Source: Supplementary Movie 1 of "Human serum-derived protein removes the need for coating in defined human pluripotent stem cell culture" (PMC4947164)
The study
The authors test ways of growing human pluripotent stem cells in the defined medium E8. They compare plastic pre-coated with a vitronectin peptide (E8:VN) with uncoated tissue culture plastic where inter-alpha-inhibitor (IαI), a protein from human serum, is added to the medium at seeding (E8:IαI).

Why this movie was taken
To follow live cells in the two conditions. The cells are the human embryonic stem cell line HUES1, split as small clumps with an enzyme-free reagent and seeded in 6-well plates. The opening card reads HUES1 passage 60, E8:VN culture, EDTA passage, 96 hours, 15 min interval. The conditions probably follow one another, each with its own title card and the clock restarting, but only the E8:VN card was seen. Grey images without a described fluorescent marker, taken with an oCelloscope in an incubator, every 15 min from seeding up to 96 h. Medium was changed about every 24 h. No scale is given.

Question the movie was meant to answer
How do the cells behave after seeding in each condition, and do the conditions differ in timing or manner?

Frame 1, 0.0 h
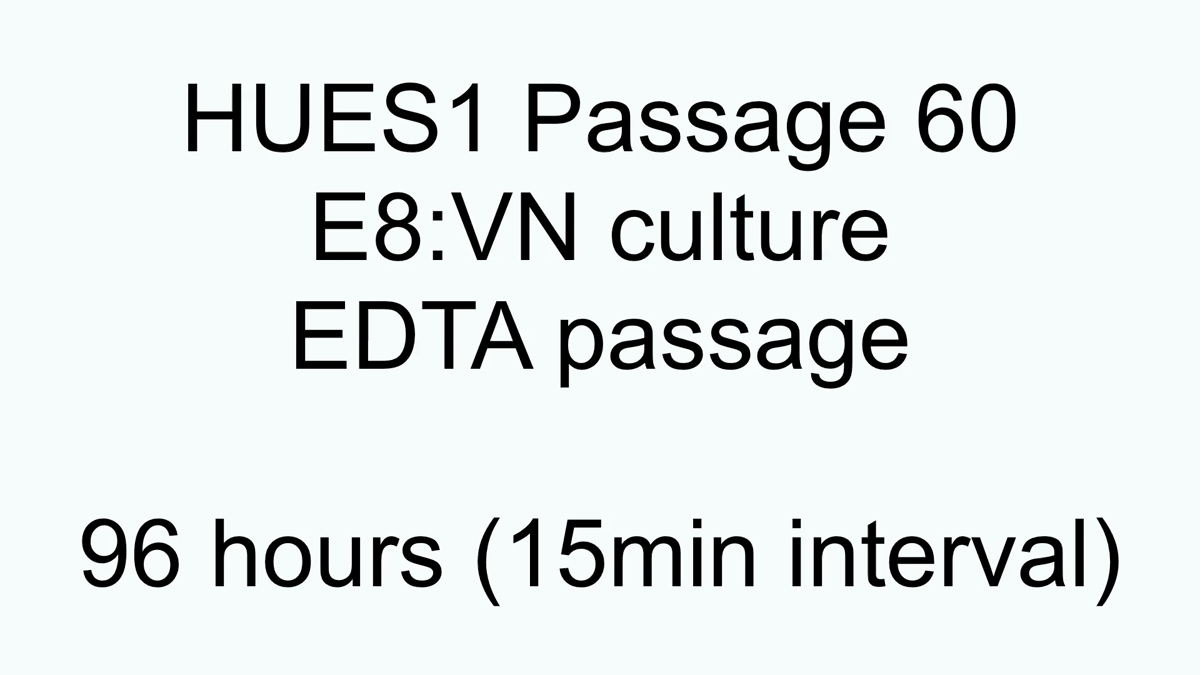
Human embryonic stem cells live as a tightly joined epithelium and survive poorly alone. E-cadherin, which needs calcium, binds neighbours together, while integrins grip the matrix below and pass on survival and spreading signals through focal adhesion kinase, Src and the actin cytoskeleton. In other studies, cells that lose both kinds of contact often over-contract through ROCK and myosin, bleb and die. EDTA removes the calcium and magnesium these adhesions need, so the sheet lifts off as small clumps that keep some of their cell contacts. After seeding, the clumps must re-attach, spread and divide. E8 supplies insulin, FGF2 and TGF-β-type signals for growth and pluripotency, but no adhesion protein. In this first condition the vitronectin peptide provides that foothold, and αvβ5 integrin is the receptor known from other work. The comparison asks whether IαI, a serum proteoglycan made of bikunin and heavy chains joined by chondroitin sulfate, can support attachment to bare plastic when simply added to the medium, and whether it changes when or how cells spread.

No cells are visible yet: the frame is only the card naming HUES1 at passage 60, E8:VN and EDTA passage. The cells have presumably just been seeded as loose, rounded clumps, but their attachment and viability cannot be judged here.

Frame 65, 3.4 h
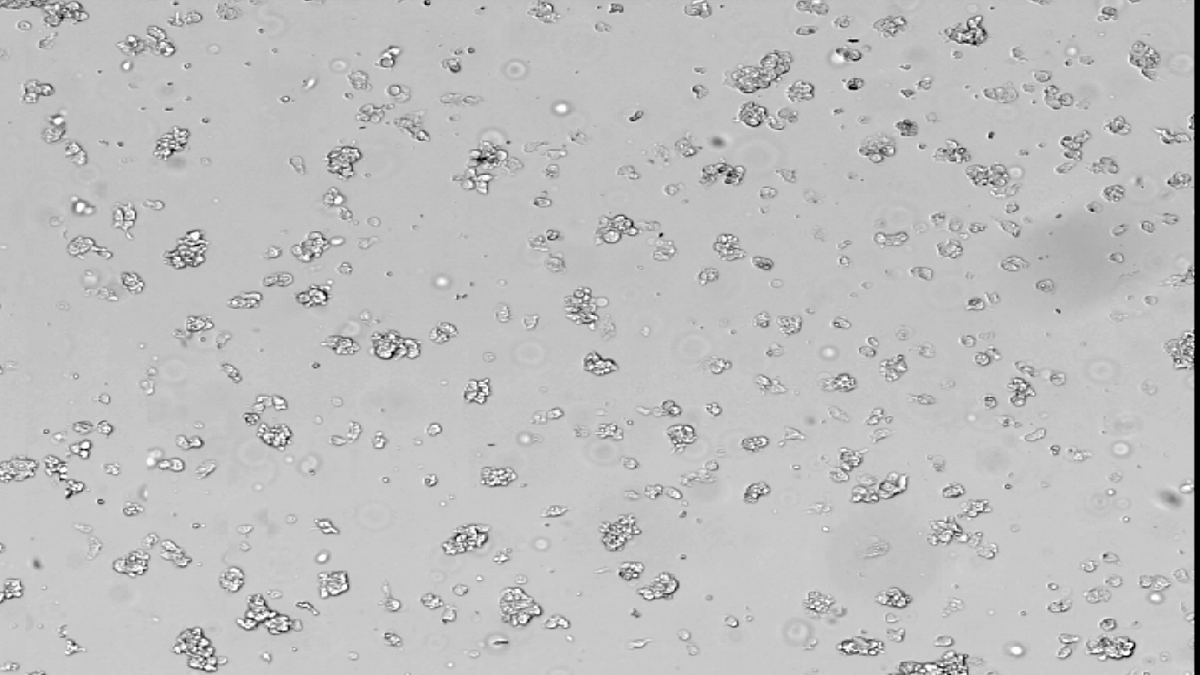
The clumps lie over the vitronectin peptide, but nothing yet shows that they hold it. The title card occupies the first 3.3 labelled hours and this is at or next to the first image of cells, so the culture is probably close to the start of recording. The larger clumps are bumpy mounds of rounded cells, and many small groups and lone cells are pale and irregular, some with angular or pointed outlines. Integrins pulling cells flat could give that outline, but cells just detached by EDTA are also irregular, so shape alone does not establish adhesion. Within the mounds, E-cadherin probably re-forms now that calcium is back, and that cohesion, with few cells touching the plastic, would slow flattening.

EDTA has also left many singles and pairs, the cells expected to be most at risk. Out-of-focus bright spots and rings are probably cells or debris still floating. With a single view, neither attachment, movement nor death can be judged.

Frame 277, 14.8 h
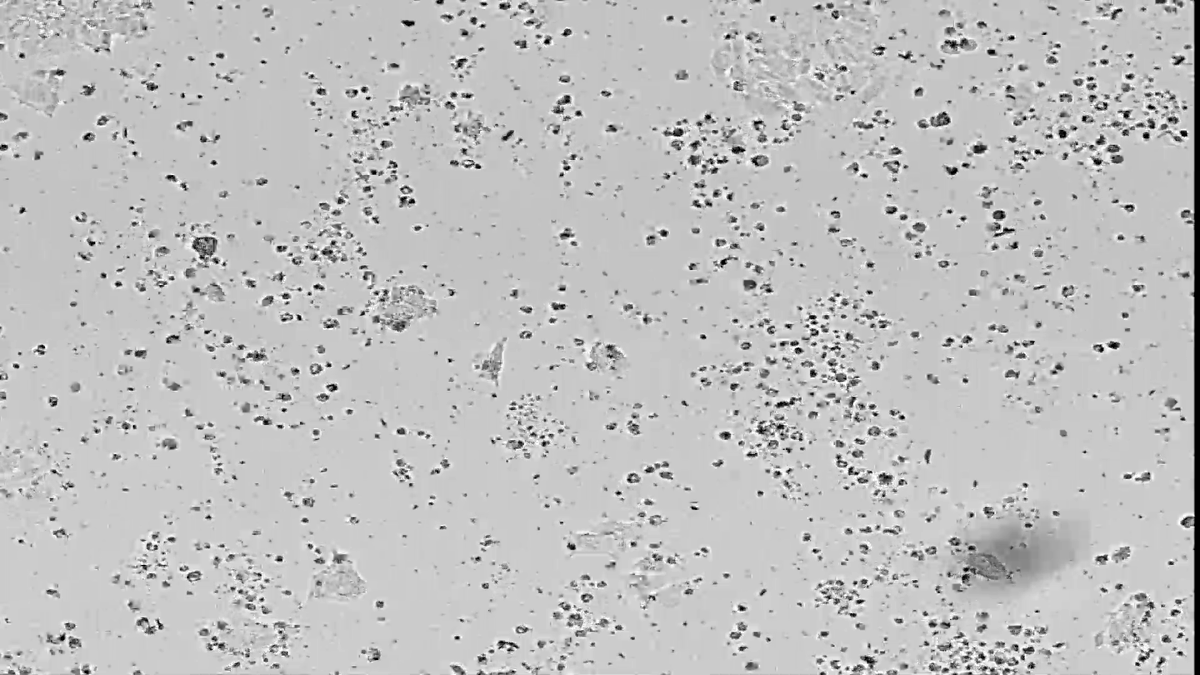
Most of the seeded cells appear to be dying, while a minority secures adhesion and founds the colonies. By 3.6 h the clumps lie in a quite different arrangement, so those seen at 3.4 h were still loose. From then on most clumps hold their places, which fits integrins now gripping the ready-made peptide. The large mound near the upper right sends out a thin margin by 4.2 h and is a flat sheet with pointed edges by 4.5 h, so the fastest spreading takes about one labelled hour from the first image.

Most others fail. By 5.3 h dark rounded cells and small fragments surround the clumps. By about 9 h most clumps have broken into scatters of bodies smaller than a cell, and the loss then slows. This fits apoptosis, probably driven by ROCK-myosin over-contraction and weak integrin survival signalling after EDTA, though no death marker confirms it. A contrast change after 3.4 h exaggerates the darkness, but not the later fragmentation.

The survivors are flat, low-contrast islands. The two near the upper edge become broader and thinner by 14.8 h, with some angular cells and small patches elsewhere. Spreading, perhaps with cells joining, probably explains this more than division so early. Vitronectin supports rapid attachment, but only a few groups establish themselves.

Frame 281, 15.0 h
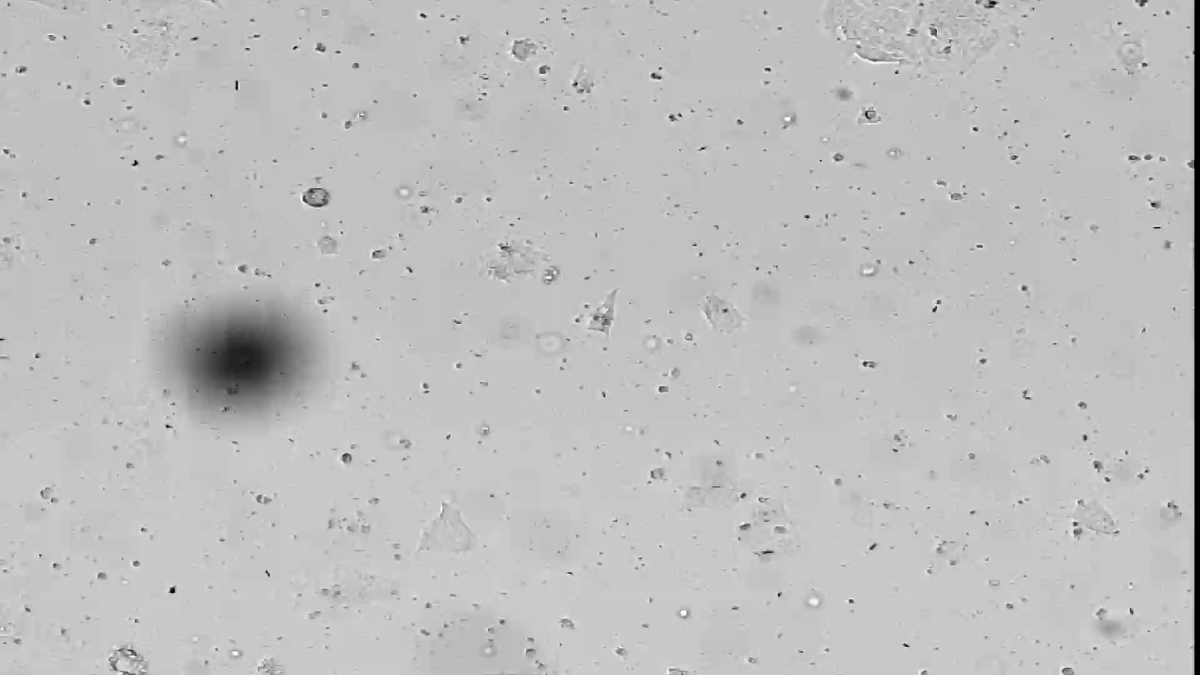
The survivors are now sorted from the dead by how firmly they hold the matrix. Most dark bodies and fragments vanish between two images, far too fast for cells to digest or clear them. This is almost certainly the medium change, whose flow acts as a crude adhesion test. The whole view has also shifted, probably because the plate was handled, so displaced cells have not migrated.

The spindle-shaped cell, the triangular cell, the small flat patches and the broad island at the upper edge all keep their shape and relative positions. Their integrin anchorage to the vitronectin peptide therefore resists flow. One compact clump also holds without having spread. The dense scatters of fragments are largely gone, which supports the earlier reading of death, although detachment alone does not prove it. Soft rings are probably debris still floating.

Nothing here shows growth or division. If this is the first scheduled change, at about 24 h, the labels run about twofold behind true culture time, since only 11.5 labelled hours separate it from the first image of cells.

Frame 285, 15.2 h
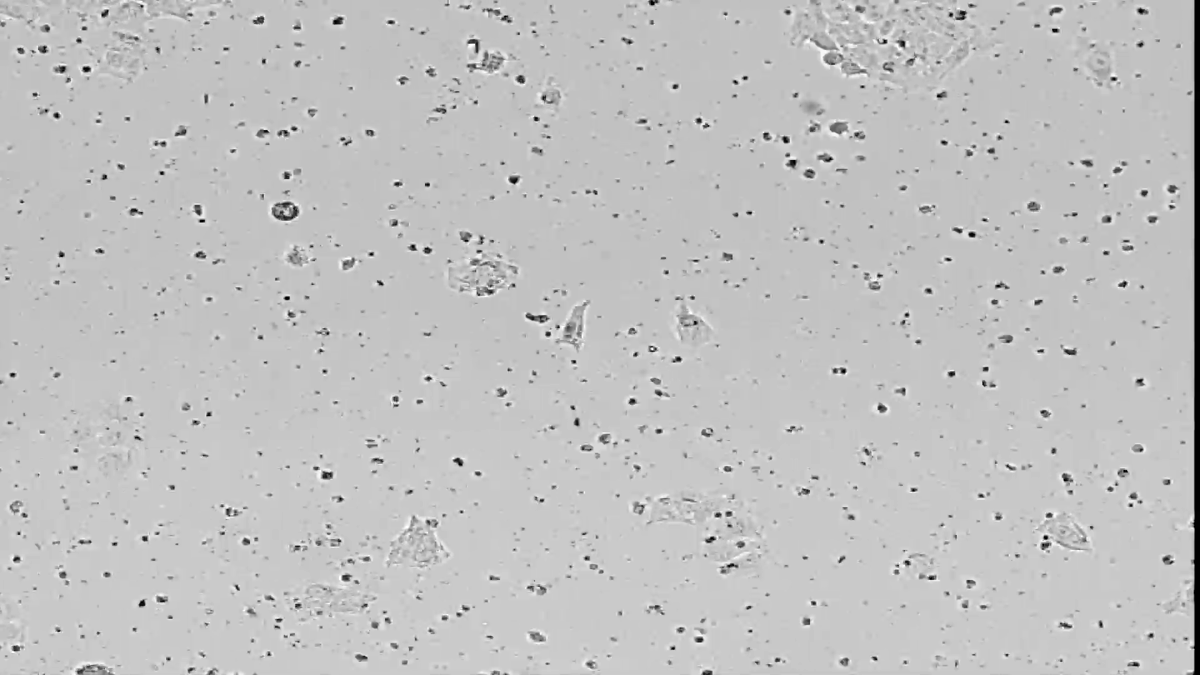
Dead material is raining back onto the culture, while the living cells hold the places they secured through integrin adhesion. Dark, compact bodies reappear by the next image and then mostly stay where they land. They now lie scattered across the plastic rather than in dense heaps around former clumps, as expected if the medium change lifted loose dead cells and fragments and gravity returned them. Sharper focus probably adds to the contrast. This corrects the earlier note: much of the vanished material was resuspended rather than removed, so its reappearance is not a new wave of death.

The spindle cell, the triangular patch, the flat islands and the round, unspread body all shift together with the view, so none has migrated. The upper island now shows packed cell outlines, fitting a cohesive epithelium, probably joined by E-cadherin. The sharper outlines and slightly altered edges of small patches may reflect focus; growth or division cannot be inferred over so short an interval.

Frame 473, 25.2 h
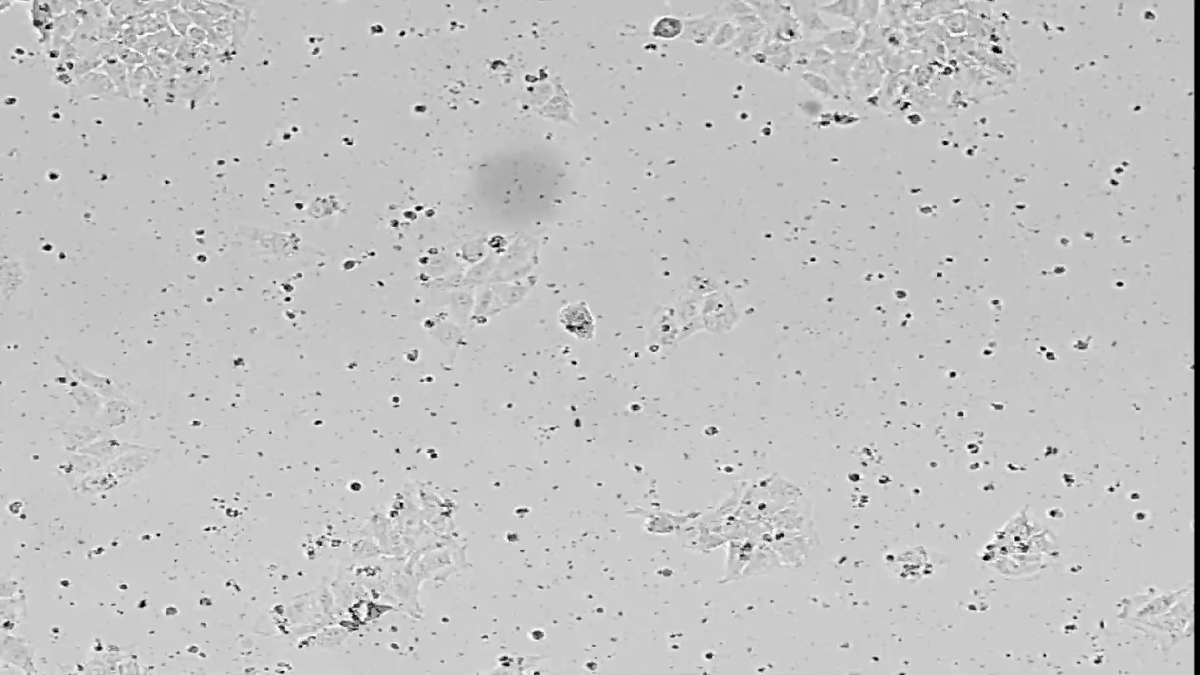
The surviving cells have moved from holding on to expanding as colonies. The small patch at the centre first sends out pointed protrusions, by 18.5 h stretches into a thin sheet, and from about 21.9 h opens into a group of roughly ten visible cells. Integrin-anchored, actin-driven spreading probably leads. Division probably contributes, since the two upper islands also broaden while staying densely packed, but no mitosis can be followed here.

Growth is not steady. The right-hand patch contracts by about 20 h and flattens again, and the lower central island draws in at 23.6 h, with radiating processes, then re-spreads. Actomyosin tension probably competes with adhesion. The two lower-left patches meet, suggesting that colonies also grow by merging.

The compact clump loosens into dark bodies by about 18 h, and from 19.4 h a cell spreads out among them, angular by 20.0 h and flat by 22.6 h. At least one of its cells therefore survived and attached late, while the rest were probably dying. The spindle cell rounds up at 21.8 h and remains mostly compact and bumpy, with only a brief pointed shape near 24.5 h, too long for ordinary mitosis alone. Its earlier resistance to flow did not guarantee stable spreading.

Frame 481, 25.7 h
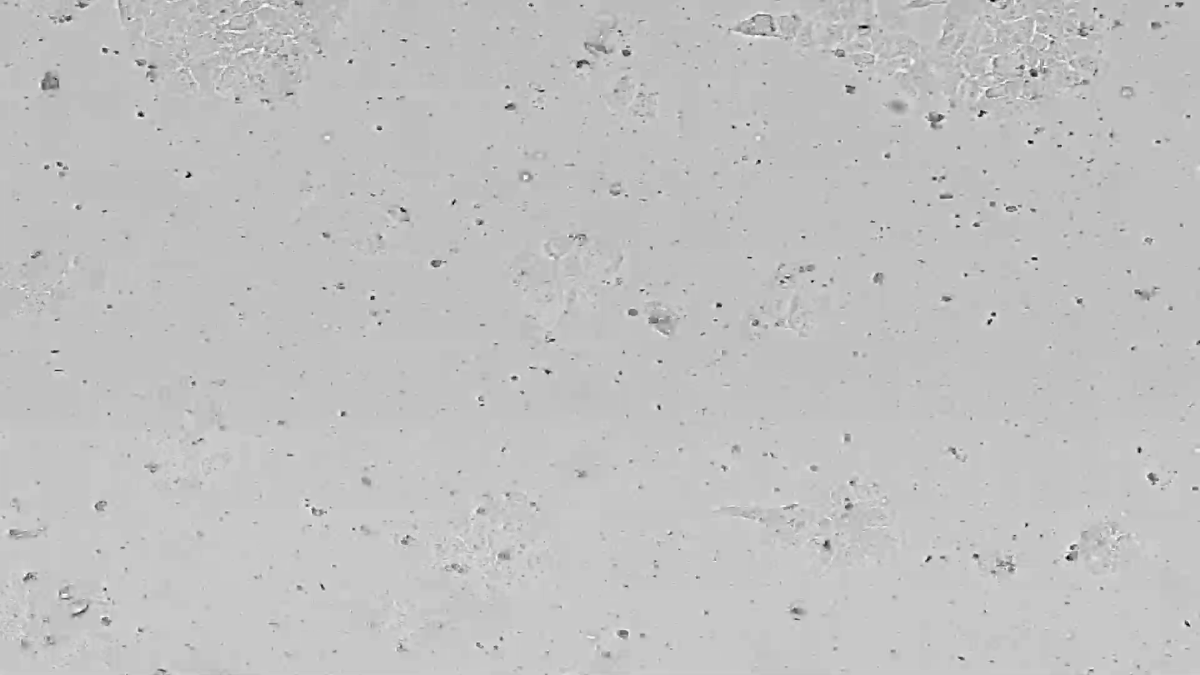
The colonies pass a second adhesion test, and living cells again prove much better anchored than the dead. In one step, many dark bodies vanish from the open plastic and from the surface of patches, including most of those on the right-hand patch. The view had already shifted one image earlier, so this is probably another medium change. The flat colonies keep their arrangement; they look fainter because focus changes, not because cells are lost. The former spindle cell also stays put and is now flatter and angular beneath a few dark bodies, so it is probably alive and gripping.

Just before the loss, a compact cell at the tip of the lower central island flattens into a long point and keeps that shape. A rounded cell on the edge of the upper right island also becomes pointed. Integrin-based, actin-driven protrusion is probably re-spreading both.

Two apparent feedings about 10.6 labelled hours apart, against a 24 h schedule, strengthen the suspicion that the labels understate elapsed time, perhaps about twofold.

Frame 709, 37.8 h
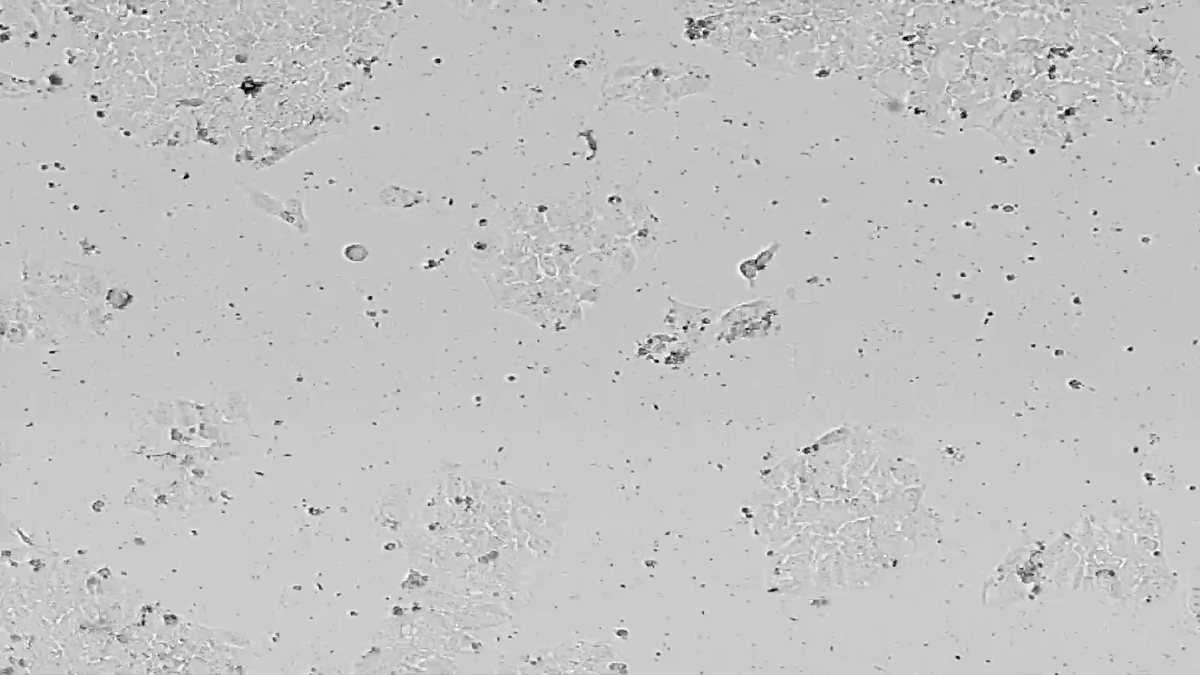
The established colonies now grow by proliferation as well as spreading, and two cells are seen dividing on the vitronectin peptide. A small cell below the upper left island rounds up at 35.7 h, is two bodies by 36.5 h, and both flatten again by about 37 h. The spindle cell right of centre rounds at 36.5 h and becomes two-lobed at 37.1 h, and one half then elongates away from the other. Another flat cell nearby has just rounded, perhaps to do the same. Rounding lets the spindle form while the cell keeps its place.

The upper left island widens over bare plastic, the central and lower right colonies become broad, densely outlined sheets, and the right-hand patch enlarges several-fold. Stationary debris shows that these margins truly advance, and because cells stay packed as area rises, division probably supplies cells there too. The central colony contracts and gaps open between its cells near 27.4 h, then close by 29 h.

Small groups stay unstable. The left-edge patch bunches darkly along its rim at 35.5–36.2 h, then re-flattens with a rounded cell beside it. The former spindle cell re-spreads by 26.7 h, rounds at 29.0 h and becomes a grainy cluster by 31.8 h, probably dying. Neighbour contacts probably stabilise larger colonies.

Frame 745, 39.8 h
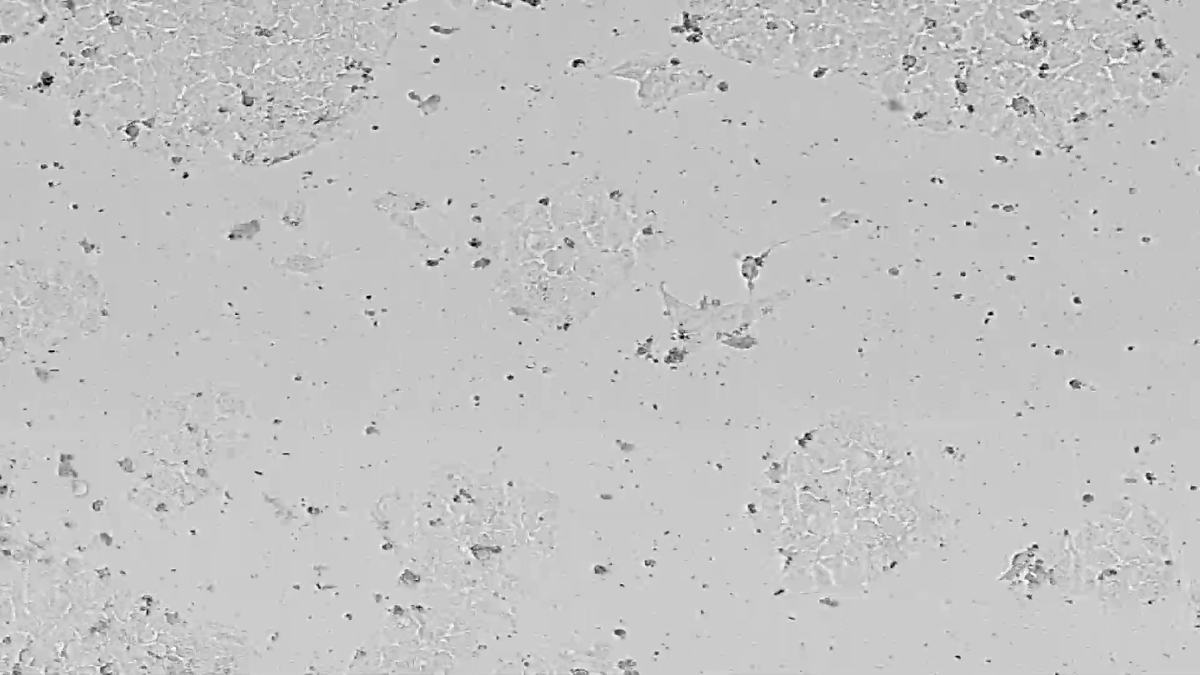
A third cell divides on the vitronectin peptide, again on open plastic, so proliferation clearly contributes to growth. The smooth round cell below the upper left island, which was flat until about 37.1 h, becomes two touching round cells at 38.2–38.6 h. They then stretch and pull apart along a thin strand, probably a late cytokinetic bridge, and both are flat by about 39.2 h. Integrin-driven re-spreading and traction in opposite directions would stretch the bridge and help cut it. By 39.8 h one daughter is flat and alone; the other has probably reached the neighbouring small patch.

Right of the central colony, the two halves of the cell that divided earlier also separate. One stays compact, while the other moves off and flattens into a distant foot, joined to it by a strand that thins steadily. This is most simply a long-lasting bridge between daughters, although a protrusion from one cell could look alike.

The dark rounded cell beside the left-edge patch instead travels across bare plastic, changing outline at every step. Its weak hold suggests a dying or loosely tethered cell, though active movement is possible. The large colonies barely advance.

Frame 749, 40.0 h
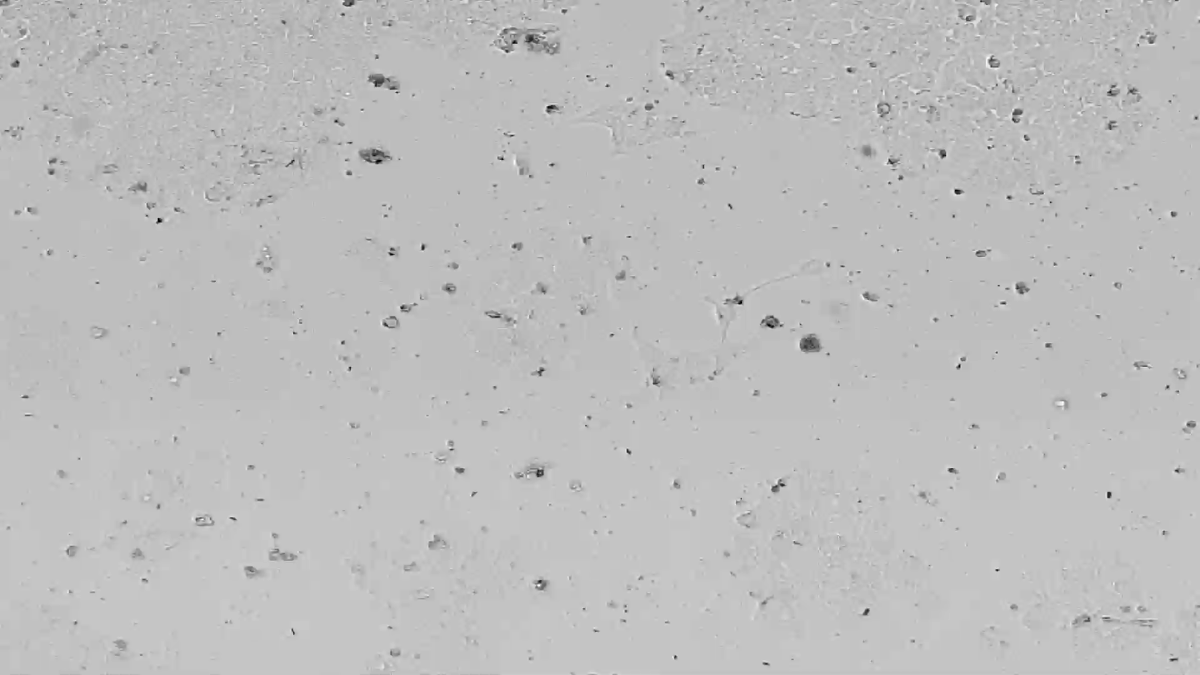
The colonies go through what looks like a third medium change, and integrin anchorage again separates established cells from loose ones. Within one or two images the dark clusters beside the stretched patch right of centre mostly disappear, as does the heap at the edge of the right-hand patch, while large rounded bodies appear on plastic that was empty. Cells cannot grow or divide that fast, so these are probably detached cells or debris carried in by the flow.

The upper islands, the triangular cell and the spiked central patch keep their arrangement as the view shifts; the lower colonies look faint mainly because focus changed. The thin strand right of centre and its distant foot also survive, so both ends are truly anchored. The compact daughter at its near end now looks flat and triangular, having either spread or shed attached debris.

The flat daughter of the recent division can still be found, faintly, at its place beside the small patch, so a cell that has only just re-spread already resists flow. The dark cell on open plastic near it is missing from its expected place, fitting a weak hold.

